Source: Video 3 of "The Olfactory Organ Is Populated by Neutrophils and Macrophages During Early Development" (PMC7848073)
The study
The authors image immune cells in and around the olfactory organ of living, anaesthetised zebrafish larvae, and use copper sulfate in the water as a chemical challenge to the organ.

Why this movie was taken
To follow macrophages, neutrophils and olfactory sensory neurons together in one 5-day-old triple transgenic larva, Tg(mpeg1:mCh);Tg(mpx:EGFP);Tg(OMP:YFP). Red is mpeg1:mCherry (macrophages). Green contains two reporters: OMP:YFP (ciliated olfactory sensory neurons, whose axons run to the olfactory bulb) and mpx:EGFP (neutrophils), so they cannot be told apart by colour alone. Single panel showing an olfactory organ; live larvae were generally mounted in frontal view. Each frame is a maximum projection of 150 µm depth (3 µm sections), one per minute for about 2 h; the clock in minutes is at upper left. Copper sulfate (10 µM final) was added at minute 30. Scale bar 50 µm according to the video caption.

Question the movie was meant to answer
Do the position, movement, shape or brightness of the red and green cells change over time, before and after copper is added, and if so how?

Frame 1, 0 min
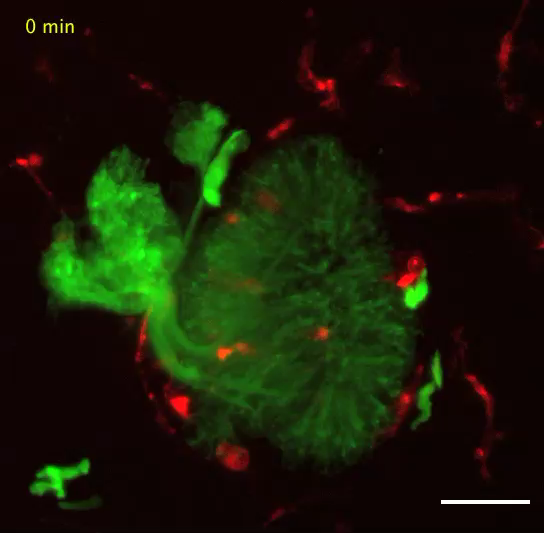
The olfactory organ is a sensory pit whose OMP:YFP ciliated neurons each send a dendrite to the odour-exposed surface and an axon to the brain. Here their fine processes radiate through the rounded epithelium, and their axons gather into a thick olfactory nerve that fans out into brighter, lobed terminal fields in the olfactory bulb. These are the glomerular territories where, in zebrafish generally, sensory axons synapse onto bulb neurons. One slim fascicle leaves the main bundle for a separate terminal field.

Because the dendrites meet the water directly, toxicants reach these neurons easily. Copper is known from other work to damage them and, in other zebrafish sensory tissue, to attract neutrophils. The experiment asks how resident immune cells behave before and after that insult.

At this point no copper is present. The mpeg1:mCherry macrophages lie mostly around the organ, many thin and extended as in tissue surveillance, others compact or rounded; a few overlap the epithelium and nerve, though the projection cannot prove they are inside. The few bright, compact or irregular cells outside the rosette are probably mpx:EGFP neutrophils, judged by shape because they share a channel with the neurons. One abuts a macrophage at the organ's edge, and another lies beside the slim fascicle. The neuronal architecture looks intact.

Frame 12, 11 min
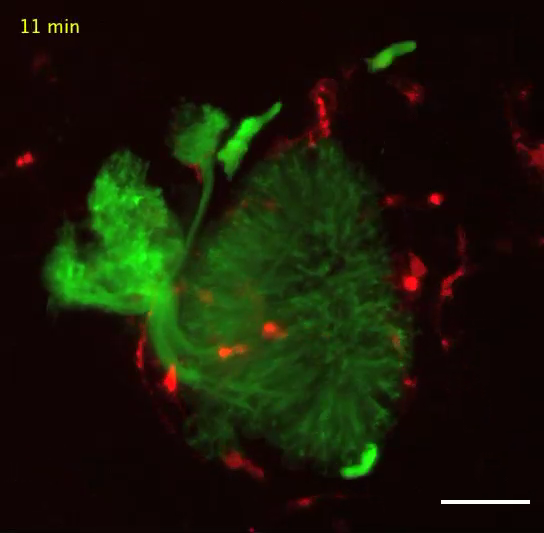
Before any copper is added, the neutrophils are already patrolling quickly and changing direction, while most macrophages hold their ground. This motility strengthens the earlier shape-based identification, because the OMP:YFP neurons and axons stay in place. Neutrophils alternate near-stationary minutes with runs of up to about 45 µm per minute. The one beside the slim fascicle heads away, and what is probably the same cell returns by 11 min. Another leaves the field.

In the first minute, two neutrophils probably trade places at the organ's lateral edge. The one that abutted the edge macrophage enters the rosette's outline, crosses much of it and loops back to its ventral-lateral margin, if it is one cell throughout; it could be within the epithelium or above or below it. The other, from just below, overlaps that macrophage at 4–6 min, then crawls past a second macrophage, so this was passing contact rather than engulfment.

Macrophages mainly remodel locally: one near the organ's edge rounds up and then spreads along it, while another shifts about 15 µm toward the nerve.

Such back-and-forth crawling probably reflects surveillance, although mounting stress could contribute. Copper's effect must be judged against this active baseline.

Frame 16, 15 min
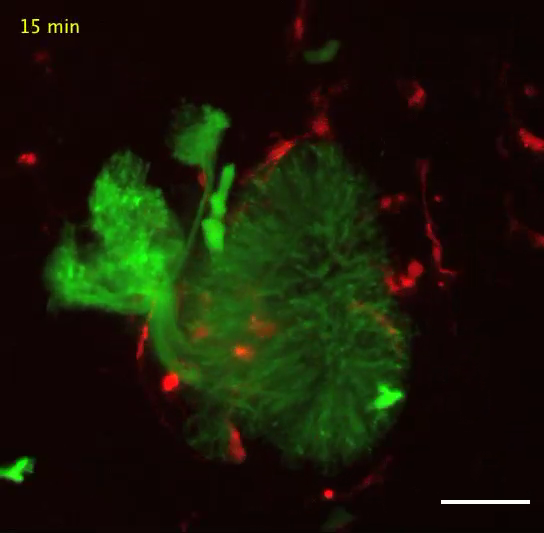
Still before copper, the neutrophil beside the slim fascicle is choosing a path by amoeboid branching, probably testing competing actin-driven fronts. It stays put until 12 min, forks at 13 min with one arm overlapping the fascicle, then withdraws that arm and enters the gap between fascicle and epithelium, moving about 40 µm overall. The neutrophil at the organ's ventral-lateral margin reshapes for about two minutes, then probably the same cell lies some 30 µm along the margin at 15 min, a stop-and-go pattern. Others enter or leave the imaged volume.

Macrophages are remodelling more than moving. At the organ's dorsal edge, one stretches along the epithelial border while a connected body rounds up; by 14–15 min only a thin bridge joins them, so these may be two touching cells. Another, lateral to the organ, changes from branched to a thin process about 70 µm long. One beside the nerve rounds up.

The OMP:YFP epithelium stays intact, so visible injury is not needed for this activity. The axon bundles at the root of the nerve begin to dim without retracting, more likely a shift in depth than axon loss.

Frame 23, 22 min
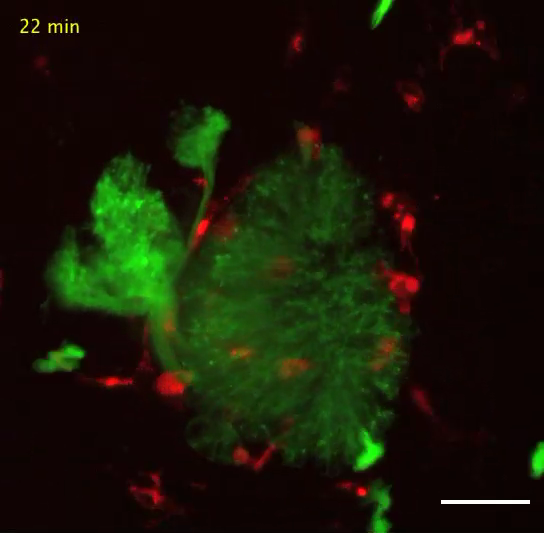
Eight minutes before copper, the immune cells are moving further and meeting more often. The neutrophil between fascicle and epithelium advances deeper at 16 min, swaps front and rear by 17 min, trailing a thin tail, and heads back out. By 20 min it has probably crawled about 120 µm and left the organ, although that needs one step of some 70 µm in a minute, so another cell could have taken over. Such quick repolarisation fits exploratory search better than a fixed gradient.

Macrophages can also travel. The body stretched along the organ's dorsal edge slides roughly 55 µm by 18 min and settles beside the fascicle, while the rounded body stays near the dorsal end, supporting two cells. The slider overlaps the reversing neutrophil at 17 min, but contact need not have caused the turn. At the dorsal end, a fainter neutrophil overlaps the rounded macrophage by 21–22 min; depth is unresolved. Laterally, the long thin macrophage process shortens into compact bodies near the epithelium, and another macrophage rounds up over its edge. The ventral-lateral neutrophil hugs the rim, and another approaches from outside.

The OMP:YFP epithelium holds its brightness, but the nerve trunk, the axon fan in the organ's base and the lower bulb field are fading. With no toxicant present, a depth shift is the likeliest cause.

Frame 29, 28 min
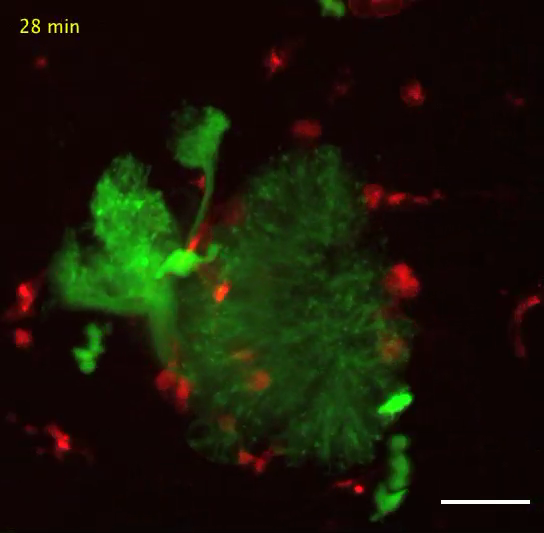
In the last minutes before copper, both immune cell types are travelling along the tissue borders around the olfactory nerve, so traffic there does not require the toxicant. Probably one neutrophil enters from outside at 23 min and crawls some 170 µm in five minutes, first at about 40–50 µm per minute, near the top of the range seen so far. It slims to fit the gap between fascicle and epithelium, slows, bunches against the macrophage there at 27 min, then turns onto the base of the fascicle trailing a tail. The slowing could reflect confinement or contact.

A macrophage is just as mobile: the thin cell beneath the nerve probably moves up along it, overlapping the axons at 24–26 min, and reaches the rosette's outline by 28 min. At the dorsal end, the faint neutrophil leaves its macrophage by 23 min, arguing against engulfment. The rim neutrophil advances, pauses, then backs up slightly.

The OMP:YFP epithelium is only slightly dimmer, but the nerve trunk and lower bulb field have lost about 40% of their starting signal before any copper arrives. Later fading of these axons therefore cannot be read simply as injury.

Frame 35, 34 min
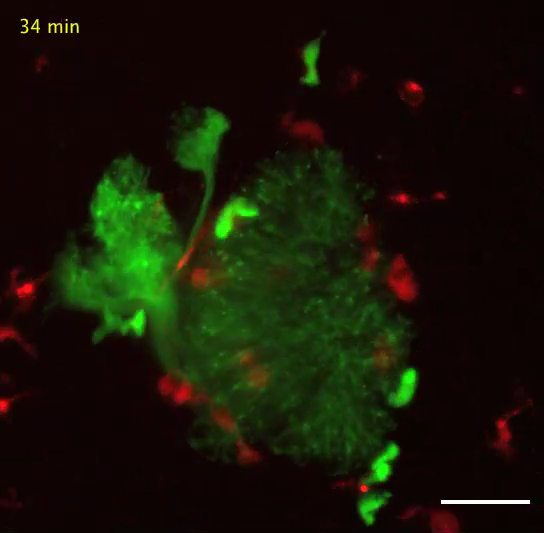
Four minutes into copper exposure, neutrophils are closing on the organ from several sides, but their search style has not clearly changed. The neutrophil at the fascicle base overlaps a macrophage at 29 min and stretches into the rosette's outline at 30 min behind a broad, forked front. By 31 min it has doubled back about 30 µm, and it then crawls up the organ's edge. This turn coincides with copper addition, but similar reversals occurred before.

After 31 min, another neutrophil descends from outside, and the one beneath the bulb stretches, then reaches the nerve's border by 34 min. These approaches could be early chemoattraction or chance. The rim neutrophil elongates along the margin at 32 min, then withdraws. Of the pair below it, one slips past a small macrophage, again without engulfment.

Macrophages also redistribute: one stretches from the organ's ventral end into its outline from 29 min, before copper, and the lateral cell's body probably slides along the rim after 31 min.

The OMP:YFP epithelium keeps its radial plan, but by 34 min small dark gaps and bright specks are appearing in it and it is slightly dimmer. That could be a first effect of copper, though the dimming began a few minutes earlier.

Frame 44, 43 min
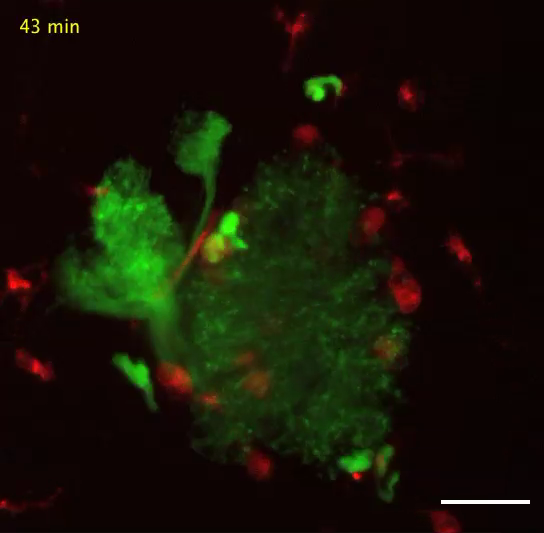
Thirteen minutes into copper exposure, the OMP:YFP epithelium is showing its first clear change. Its fine radial processes have become progressively more broken and punctate, with darker gaps, and it dims by about a tenth while the upper bulb terminals lose only half as much. Dendrite damage would fit copper's direct access to the surface, though a depth shift or loss of YFP fluorescence could also contribute. The nerve trunk, which faded before copper, now holds steady.

The neutrophil response is still mixed. The rim neutrophil probably turns into the rosette's outline at 37 min, then works down to the ventral tip by 42–43 min. The one on the organ's medial edge rounds up, stretches back, and at 43 min partly overlaps a macrophage; contact or uptake cannot be separated in projection. The neutrophil under the bulb moves along the nerve toward its base, but the one descending from outside only wavers there, weakening my "closing on the organ."

Several macrophages touching the organ become compact, while a lateral one stretches and crawls about 100 µm past the organ's flank. Another slides down and back along the slim fascicle, so no common direction has emerged.

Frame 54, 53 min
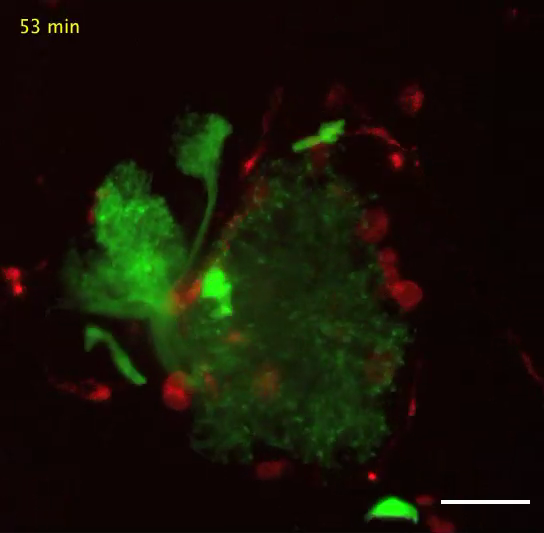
Neutrophils keep searching the organ's borders 23 minutes into copper exposure. Together they now cover roughly twice as much of the organ's outline as before copper, but individuals come and go rather than settling. The medial-edge neutrophil separates by 45 min from the macrophage it overlapped, arguing against lasting uptake, then both shift toward the nerve root. The neutrophil stretches along the edge by 50–51 min, then bunches over the rosette. The one above the organ, which had been wavering, crawls onto the medial border by 46 min, extends down it, then branches and retreats over the top by 53 min. Such reversals fit competing cues or exploratory search better than one strong gradient. Another crosses the lower rosette at 46–48 min, then probably fades at the lateral rim, while others regroup outside.

Macrophages remodel more: processes stretch into long, beaded strands along the medial and upper-lateral borders, perhaps probing injured tissue, while several on the rim stay rounded. Those overlapping the rosette's interior grow dimmer, by leaving or moving deeper. The medial strand looks fragmented by 53 min, probably from thinning.

The broken OMP:YFP texture spreads and the epithelium dims well ahead of the upper bulb, favouring dendrite damage over transient defocus; the nerve trunk holds.

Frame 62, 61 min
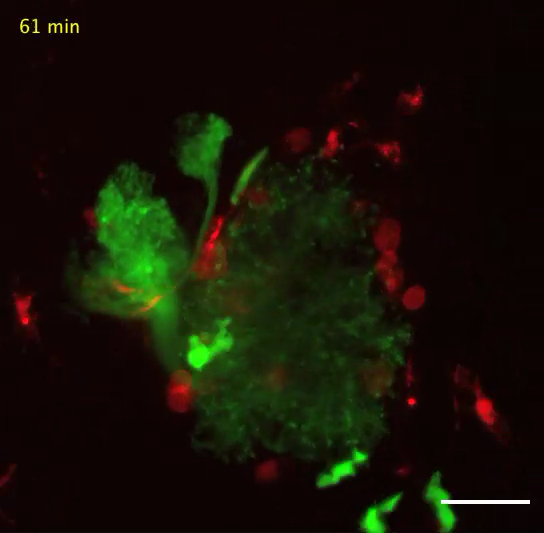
Thirty-one minutes into copper exposure, neutrophils are gathering loosely by the organ's lower-lateral border, but one cluster does not establish sustained recruitment. One, probably the cell over the rosette at 54 min, runs down the lateral rim from 57 min at roughly 10–35 µm per minute, then stretches beneath the epithelium, with two others just outside by 61 min. The top neutrophil overlaps a branched macrophage at 54–56 min, returns to the medial border by 60 min, then slims and backs up slightly. The nerve-root neutrophil stays over the medial rosette, repeatedly branching or curling, while the one under the bulb forks against a macrophage, then disappears, probably leaving the volume.

Macrophages are now engaging the nerve. One slides about 45 µm down the slim fascicle, supporting thinning rather than fragmentation of the medial strand. A bright body at the nerve–bulb junction at 56 min becomes thin arcs across the axons by 61 min, perhaps probing or crawling along them. Another approaches the lateral flank, while signal inside the rosette's outline has nearly gone.

The upper bulb terminals hold. The epithelium is no grainier, but its lateral side dims by over a tenth, so injury or loss of reporter signal is still advancing there.

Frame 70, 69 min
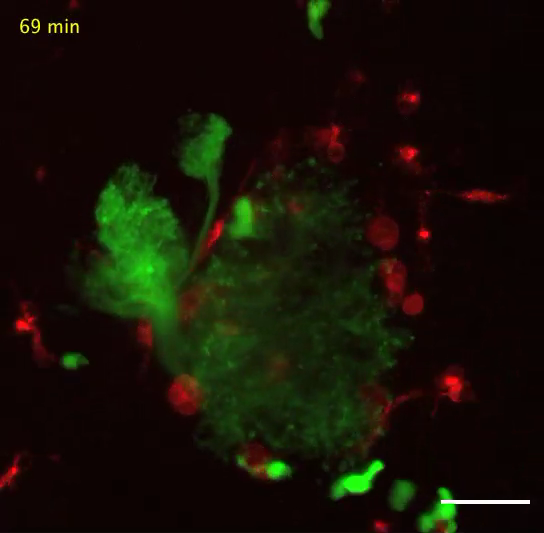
Thirty-nine minutes into copper exposure, neutrophils are lingering along the organ's lower border, modestly strengthening the case for recruitment, although cells still come and go. One, probably the cell beneath the epithelium at 62 min, already overlaps the macrophage at the ventral tip at 63–64 min. It separates at 65 min, overlaps again at 66 min, and by 69 min neutrophil signal lies on both sides of that macrophage. It may be squeezing past; wrapping or early uptake cannot be resolved in projection. Three others sit outside the lower-lateral rim.

No single direction dominates elsewhere: the nerve-root neutrophil runs about 70 µm up the medial border by 64 min, then curls and bunches there, while another retreats above the organ.

Macrophages probe just as dynamically. The medial strand reaches over the organ's top at 65–66 min, then shortens; the arcs across the axons disappear by 68 min, fitting transient crawling. The lateral macrophage extends a thin process that appears to curve along the rim. OMP:YFP axons and terminals hold, without clear further epithelial damage.

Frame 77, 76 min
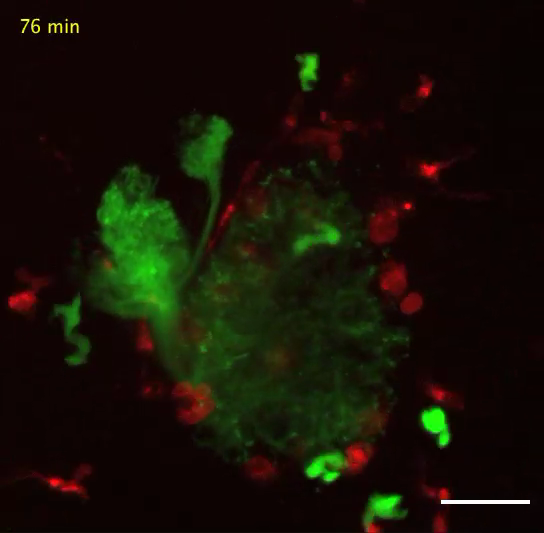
Forty-six minutes into copper exposure, neutrophils still circulate around the damaged-looking epithelium without building up, while macrophages continue to settle on its rim. The tip neutrophil pulls free by 70 min as a long, lumpy streak, and its macrophage keeps no visible neutrophil signal, so squeezing past now fits better than uptake. Neutrophils keep trading places along the lower border: one overlaps the tip macrophage at 75 min, and probably the same cell abuts the next rim macrophage at 76 min. Another climbs past the lateral flank.

The medial-border neutrophil rounds the organ's top at 72 min, then turns onto the rosette and stretches there, either entering the epithelium or crossing above or below it.

Laterally, macrophage signal concentrates along the curved process and becomes a compact body at the rim by 74 min. Another body remains outside, so this could be two touching cells separating, or one dividing its cytoplasm.

The OMP:YFP epithelium grows somewhat coarser, with brighter clumps beside darker hollows, a pattern that uniform bleaching alone would not give. Its brightness relative to the upper bulb hardly falls, and the bulb terminals keep their shape.

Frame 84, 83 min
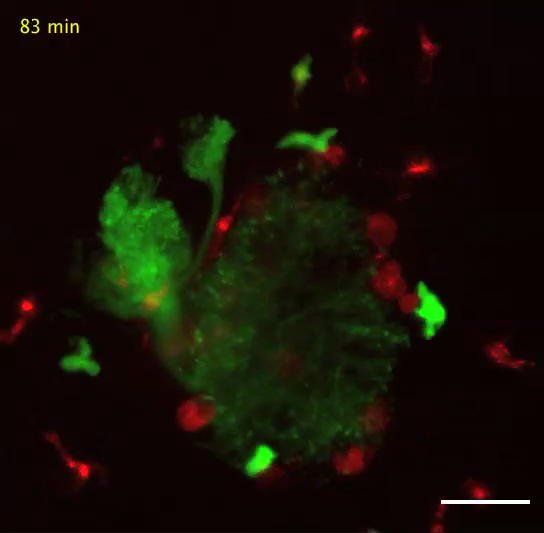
Fifty-three minutes into copper exposure, neutrophils are still patrolling and reversing, and the loose lower-lateral group disperses, which weakens the case for sustained recruitment. The lateral one passes a macrophage at 77–78 min and climbs roughly 90 µm along the flank by 80 min. It then turns back about 30 µm and lingers against a small rounded macrophage. The lower-border neutrophil repeatedly overlaps the rim macrophage until 80 min, then probably reaches the tip by 83 min, leaving no visible signal behind; this again favours contact over uptake.

The rosette neutrophil dims as it crosses medially, then returns, brightens and exits over the top by 83 min. It probably changed depth, but entry into the epithelium remains unproven.

Above the organ, neutrophil and macrophage signals travel outward together at 82–83 min: paired migration, uptake or a cell carrying both reporters are all possible. Macrophages stay rounded along the rim, while another reappears over the nerve–bulb junction. OMP:YFP axons hold, and lateral processes remain distinct, so any epithelial injury is uneven.

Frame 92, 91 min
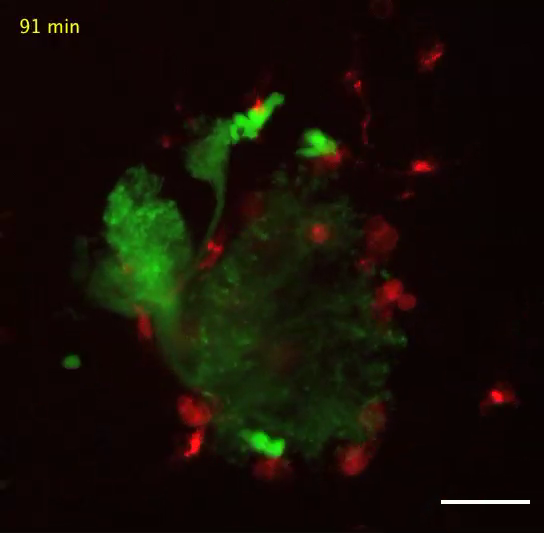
About an hour after copper addition, neutrophils still run circuits around the organ rather than settling on it. This does not fit one fixed attractant source, but nor does it exclude recruitment: in copper-injured lateral-line neuromasts, leukocytes also keep patrolling the damaged site (PMC3022775). The lateral neutrophil climbs the flank, overlaps an outer macrophage at 87 min, then probably sweeps over the top to the slim fascicle's terminal field by 91 min, about 180 µm in all; its forked shape at 90 min could hide a second cell. The top neutrophil leaves its macrophage, pauses on the medial border at 86–88 min and returns by 90 min. The tip neutrophil shuttles between rim macrophages. These returns suggest local cues or repeated contact, with no lasting uptake seen. The paired cells above exit upward, their relationship unresolved.

One macrophage crawls about 70 µm to the rounded one near the nerve root. Another compact body shifts across the upper rosette at 90–91 min, depth unknown.

The OMP:YFP epithelium opens more dark gaps by 88–91 min, including laterally, so injury may be spreading, unless focus shifted. The upper bulb dims slightly, while the slim fascicle's terminal field loses about a fifth of its signal; with its shape intact, a depth shift is as likely as axon damage.

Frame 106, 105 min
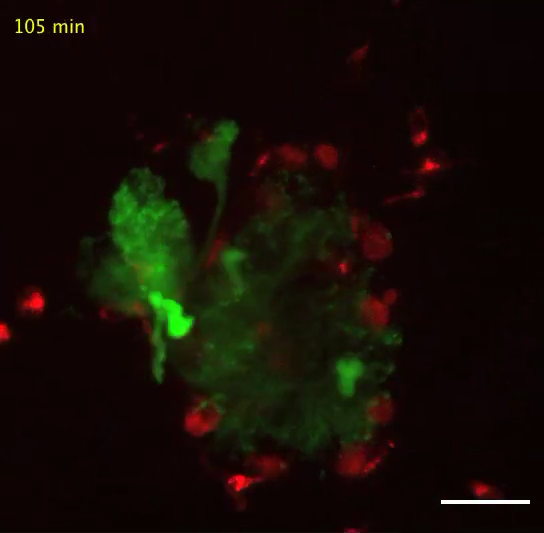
Seventy-five minutes into copper exposure, neutrophils are converging on the epithelium and its nerve root, modestly reviving the case for recruitment. The bright cell on the fascicle terminal field slides down past it and over the upper-medial rosette by 96 min, at about 25–35 µm per minute. It overlaps a macrophage at the fascicle base at 100 min and is free over the nerve by 101–103 min, again favouring contact over uptake.

Meanwhile the neutrophils at the organ's top and at its ventral tip both cross into the rosette's outline by 95 min and become dim. Dim neutrophils, probably these two, then travel through the outline for about ten minutes, one brightening near the ventral-lateral side at 104–105 min. Dimming and recovery suggest that they moved deeper and returned, so entry is plausible but unproven. A third newcomer descends from above, crosses the fascicle terminal field at 102–103 min, and is probably the dimmer cell beside the nerve at 105 min.

Rounded macrophages now also line the upper border; another stretches along the medial border at 103 min, then shortens.

Medial OMP:YFP processes look smoother and less punctate, suggesting further damage or a depth shift. The upper bulb, slim fascicle and nerve root all dim together, so axon integrity is less certain.

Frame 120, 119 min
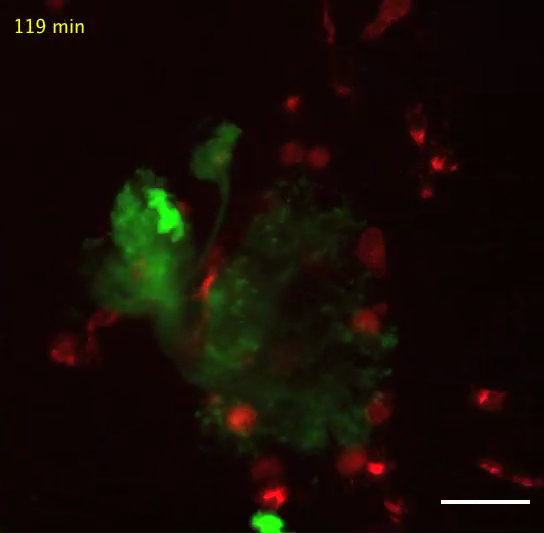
Almost 90 minutes into copper exposure, neutrophils disperse from the epithelium instead of building up, so the convergence at 105 min was a passing visit and sustained recruitment again loses support. One bright cell leaves the nerve root at 109–110 min and crawls away at about 17–45 µm per minute. It reaches the field's edge at 114 min, and probably the same cell turns back past the bulb's outer side to overlap the terminals from 117 min. Another exits the lateral rosette by 108 min, climbs the flank to 112 min, then reverses and sweeps down it to lie below the ventral tip by 119 min. The upper-medial neutrophils leave around the organ's top, drawn out into a strand about 70 µm long at 111 min, which may be one cell or two in line. Dim neutrophils still overlap the rosette at 114 and 117–118 min.

Macrophages stay closer: rounded cells persist on the rim, and the lower-medial one moves about 20–25 µm into the rosette's outline, depth unresolved. Another stretches between fascicle and epithelium, perhaps surveying damaged tissue.

The medial OMP:YFP processes look punctate again, so their smoothing was probably a depth shift or overlap. With no neutrophil covering it, the nerve trunk can be traced but is still fading, as are the terminals. Patchy epithelial gaps remain consistent with dendrite injury.

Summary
Ciliated olfactory neurons expose dendrites to the water and send axons to the bulb, while macrophages and neutrophils survey the surrounding tissue. Before copper, neutrophils already crawled, branched and reversed, alternating pauses with runs of up to about 40–50 µm per minute. Macrophages mostly remodelled locally, but some travelled along the nerve and organ borders, and several at the organ were compact by 28 min.

After copper was added at 30 min, neutrophils kept exploring. Their total cover over the organ's outline roughly doubled, but individuals came and went. Gatherings at the lower-lateral border (about 61–76 min) and over the epithelium and nerve root (95–108 min) dispersed, and cover was back near baseline after 110 min. Macrophages on the rim became larger and rounder from about 40 min, while those overlapping the rosette's interior faded by 60 min.

The OMP:YFP epithelium became progressively more broken and punctate from about 30–34 min and dimmed faster than the upper bulb until about 75 min. By 119 min it was patchy and somewhat smaller. This fits progressive neuronal injury, probably including dendrite damage. The nerve trunk and lower bulb field had already lost about 40% of their signal before copper, so their fading is not a clean measure of injury.

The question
The movie answers the question partly. Positions, movements, shapes and brightness clearly change, but copper's causal role is uncertain because this is one larva without an untreated time course. Neutrophils move vigorously before and after copper; their cover over the organ averages about 360 µm² before it and about 620 µm² from 30 to 109 min. With so few cells, and some approaching before copper, that is modest evidence for recruitment. Patrolling without settling is compatible with recruitment: leukocytes also patrol copper-injured neuromasts (PMC3022775). About a quarter of macrophages at the rim are compact and round before copper and about half after 90 min. Neuronal texture and brightness decline after copper beyond what the upper bulb shows. Bleaching, depth drift and YFP's sensitivity to pH (PMC5607329) could contribute. Projection also leaves immune-cell entry unresolved.

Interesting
First, macrophages round up, first at the rim and later, less strongly, farther away. Local injury signals, phagocytic activation or macrophage stress could explain this, and bleaching of thin processes could exaggerate it. In a second copper-treated larva of the same study, macrophages near the organs also became larger and rounder, while distant ones changed little. I am fairly confident of the shape change, but not its cause. Untreated controls, phagocytosis and death markers, and local injury without copper could separate these explanations.

Second, the sensory epithelium loses its texture and signal ahead of the upper bulb terminals. Dendrites may be injured first, with axons surviving for a time. The second larva, whose neurons also glow in the green channel, shows a similar epithelial loss after copper; in a larva with OMP:RFP neurons the epithelium dims much more slowly, so part of the loss may belong to the reporter. Confidence is moderate for the pattern and low for the mechanism. Sparse labelling with a pH-stable reporter, calcium imaging and depth-resolved death markers would test it.

Third, neutrophils repeatedly meet macrophages and usually separate (overlap at 63–66 min, free by 70 min). These meetings could exchange signals or merely reflect shared border routes. I am confident of repeated overlap, but not of signalling. Spectrally separate reporters, three-dimensional tracking against randomised tracks and macrophage depletion would test it.

